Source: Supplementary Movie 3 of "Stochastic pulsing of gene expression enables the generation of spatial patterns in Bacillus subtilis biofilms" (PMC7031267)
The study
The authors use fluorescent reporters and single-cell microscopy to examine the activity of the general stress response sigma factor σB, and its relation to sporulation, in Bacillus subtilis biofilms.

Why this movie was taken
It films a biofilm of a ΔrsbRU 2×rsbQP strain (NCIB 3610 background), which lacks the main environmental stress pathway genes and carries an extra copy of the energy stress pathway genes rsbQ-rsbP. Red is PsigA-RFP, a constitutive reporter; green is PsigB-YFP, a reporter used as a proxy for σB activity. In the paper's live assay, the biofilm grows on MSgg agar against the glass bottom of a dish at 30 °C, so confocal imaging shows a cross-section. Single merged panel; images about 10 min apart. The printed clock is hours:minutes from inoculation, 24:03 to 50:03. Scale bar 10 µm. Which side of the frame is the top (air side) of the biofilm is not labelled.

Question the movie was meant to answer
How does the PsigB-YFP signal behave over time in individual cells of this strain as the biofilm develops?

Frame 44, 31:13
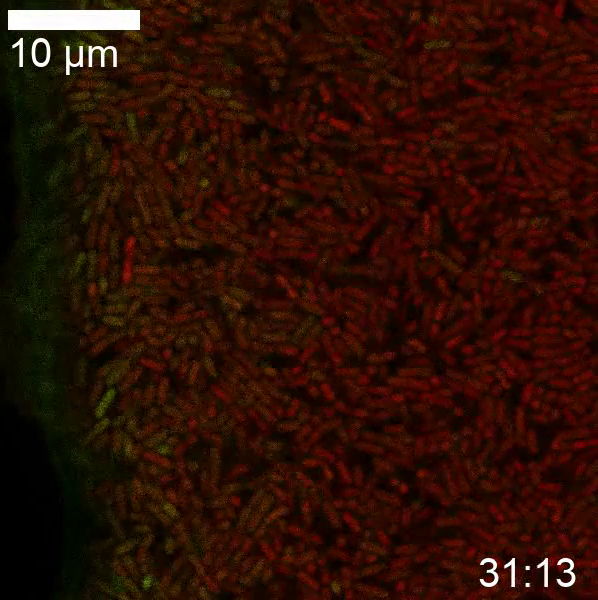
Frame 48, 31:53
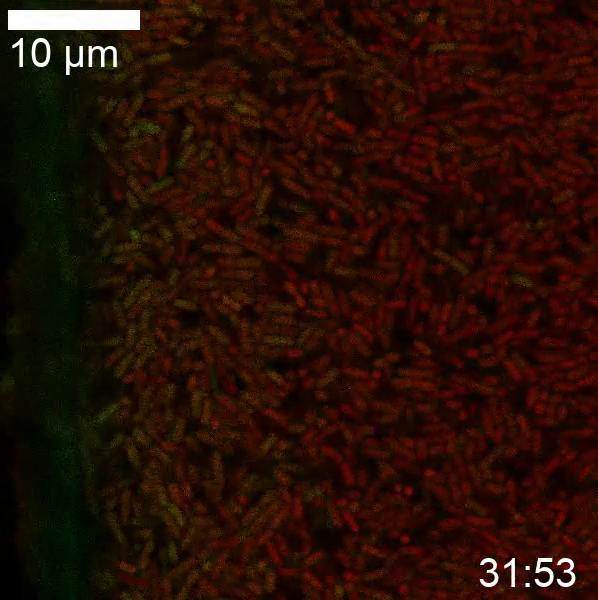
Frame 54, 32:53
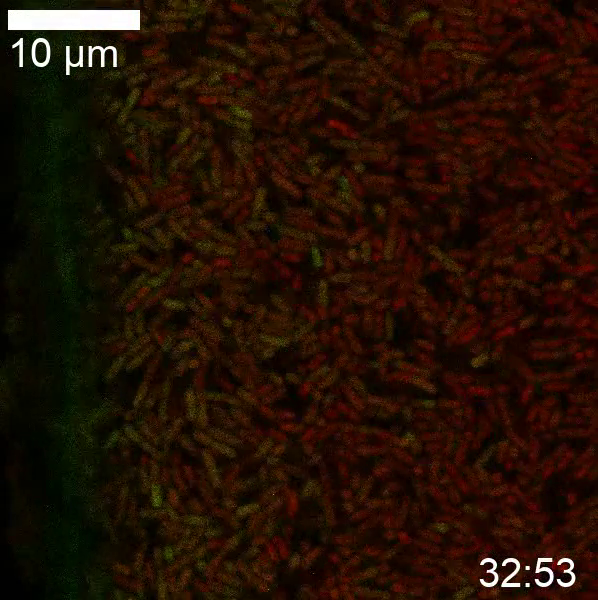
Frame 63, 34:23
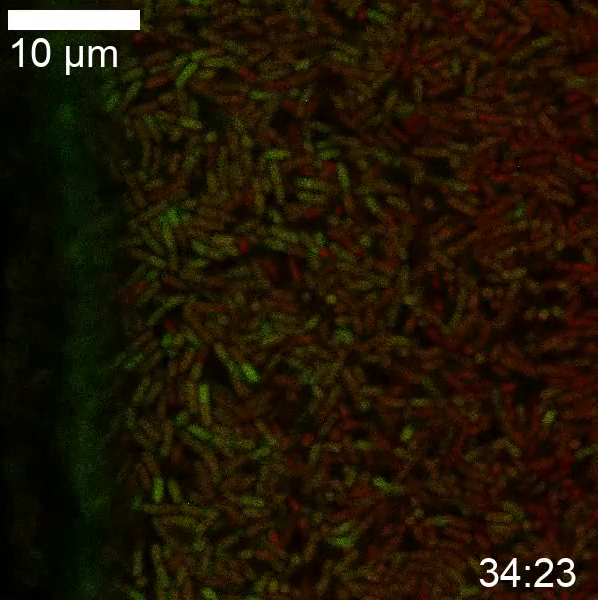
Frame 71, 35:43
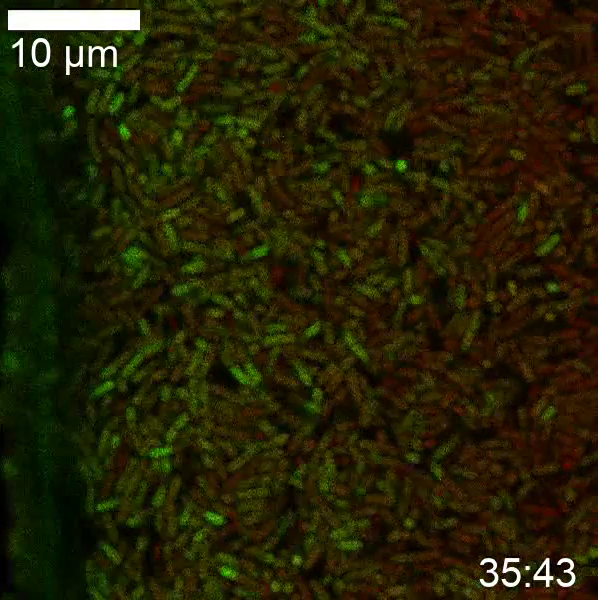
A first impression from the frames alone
A shared σB reporter baseline falls, rises and flattens over hours beneath the asynchronous single-cell episodes. Seen: shared PsigB-YFP is lowest around 31:13-31:53, rises at all depths from about 32:53, plateaus near 37-38 h, declines mildly to about 44 h, then rises again. By 50:03 layers 15-25 µm behind the front nearly match the edge. Known: RsbQP relays energy stress and can free σB through RsbV. Inference: single-cell σB noise rides on a slow, community-wide input, such as oxygen, carbon or ATP state, that moves inward. Pulse counts or means alone would mix the two layers. The notes report a similar dip in a companion ΔrsbRU film, which argues against an effect unique to this strain. YFP and RFP change reciprocally during the dip and recovery, so focal depth or optics could contribute. PsigA-RFP changes little during 35-37 h and 44-48 h, when YFP rises, so those rises are harder to explain optically.

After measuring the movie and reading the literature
A shared dip and rise beneath σB pulsing
In this one bacterial biofilm film, the stress reporter fades by about half over four hours in most cells, shallow and deep at the same time, then climbs to more than double its lowest level, while neighbouring cells still differ; the cause was not tested.

What cannot be said comes first. No film of constitutive YFP, z-stack or metabolic sensor exists here, so the cause is untested, and movie 1 lacks an absolute dip.

The film was made to show that σB fires in asynchronous pulses. It also shows something slower. In closed two-hour tracks, 95% of 400 cells lose PsigB-YFP between 28:03 and 30:03, and 83% of 241 gain it between 33:13 and 35:13. Depth medians halve from about 27:13 to 31:23-31:53 and more than double by 38 h in 6 of 6 depth bands. They sag until about 44 h and climb again. The dimmest tenth moves with the median. The last climb is a change in medians: only 55% of 351 tracks rise in 44:43-46:43. By 50:03 cells 15-25 µm deep nearly match the edge.

The reader's inward movement fails. Half-rise comes at 34:53-35:13 at every depth to 30 µm. The gradient becomes shallower; no front advances.

Simple imaging faults explain this poorly. RFP is equal at YFP minimum and peak, though it drifts inversely between; haze outside the cells barely dims while cell YFP halves, although it later brightens with them. YFP is continuous through the 31:33 view change. Cell-by-cell YFP and RFP changes do correlate, so some apparent single-cell variation is focus or tracking. In-plane expansion is near zero while YFP halves, so bleaching, turnover, quenching or growth out of the plane must remove YFP.

The dip recurs in movie 2, the ΔrsbRU strain without extra rsbQP, with its minimum at 31:41. In movie 1 only the outer YFP/RFP ratio sags, and the later rise stays in the outer layers. That suits an energy-stress gradient. Yet matching clock times in two strains also suit one event in room or microscope, and a shared session could not be tested properly.

A slow shared modulation of σB activity is the best account, at about even odds. Its strongest rival is a YFP-only change in brightness; the paper has constitutive YFP only as snapshots.

The paper partly shows the pattern. Fig. 4b has 12-hourly gradients that rise, dip at 60 h and broaden; some Fig. 4d traces look low near 30-33 h. Neither is discussed as synchrony. Bulk σB change in pellicles and stress-tuned pulse frequency are known. What remains new is the resolved, depth-wide dip beneath the pulses, a new case of a known kind.

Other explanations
1. YFP-specific photophysics (about 22%): cytoplasmic pH, oxygen-dependent maturation, or bleaching outrunning synthesis. For: YFP falls without RFP, no in-plane growth to dilute it, and the fall is near-proportional. Against: the rise is less proportional and depth-limited in movie 1. Not excluded.
2. Shared environmental, session or laser-dose event acting on physiology (about 20%). For: coincident minimum in two strains at high magnification, weak at low magnification. Against: residual fluctuations and jumps do not coincide, which is weak evidence.
3. Focus or optical depth (about 5%). For: the plane wanders, and YFP and RFP changes correlate per cell. Against: opposite mean channel changes, no YFP step at the view change, ratio continuous through the movie 2 brightness jump at 32:21.
4. Display scaling, splice or bleed-through (under 5%): RFP and haze do not follow the fall; bleed-through (6% of YFP in cryoslice images) would give the wrong sign.
5. More frequent independent pulses. Pulse frequency may be what rises, but the 10th percentile moves and most tracks move together, so a shared change in frequency or tone is needed.

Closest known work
Nearest, opened: PMC7031267, the source: same films, σB gradient and pulses; left as new is the resolved 31-32 h dip and recovery shared across depth and most tracked cells. PMC10431680 (opened at passages): energy-stress pulses described as independent across population and time, frequency rising with stress, synchronised pulse also possible; mechanism only, no biofilm dip. PMC6529636 (opened at passages): community-wide change of σB activity in MSgg pellicles, opposite to σL, and anoxic medium below; bulk, 37 °C, no single cells. PMC10661151 (opened at passages): death wave followed by regained glycolytic metabolism, SigB genes heterogeneous; different system, no σB time course seen. Search only: PMC11635021, biofilm clock-and-wavefront; PMC7062081 and PMC12694845, metabolic oscillation models; no σB in the abstracts shown.

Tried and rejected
Inward wave: rejected, half-rise times within about 20 min in 6 of 6 depth bands and 7 of 7 column strips. In-plane growth dilution: expansion near zero; out-of-plane growth untested. View-change step: none in YFP. Same-session test: inconclusive; some jumps are video compression or tracking recentring. Long tracks over 25-36 frames: identities drift (rise RFP start-end correlation 0.03-0.12; forward and backward folds differ; 44:03-50:03 only 56% of 408 up). Shared fraction of squared log change is 0.70 and 0.62 in the fall, 0.40 and 0.32 in the rise, 0.28 and 0.31 in 38-42.5 h, 0.03 in the late rise. Closed tracks may favour still, well-focused cells. The one-step 'jump' track test was void. First movie 2 measurement included the plotted panel and was redone. First flow script failed and was rerun.

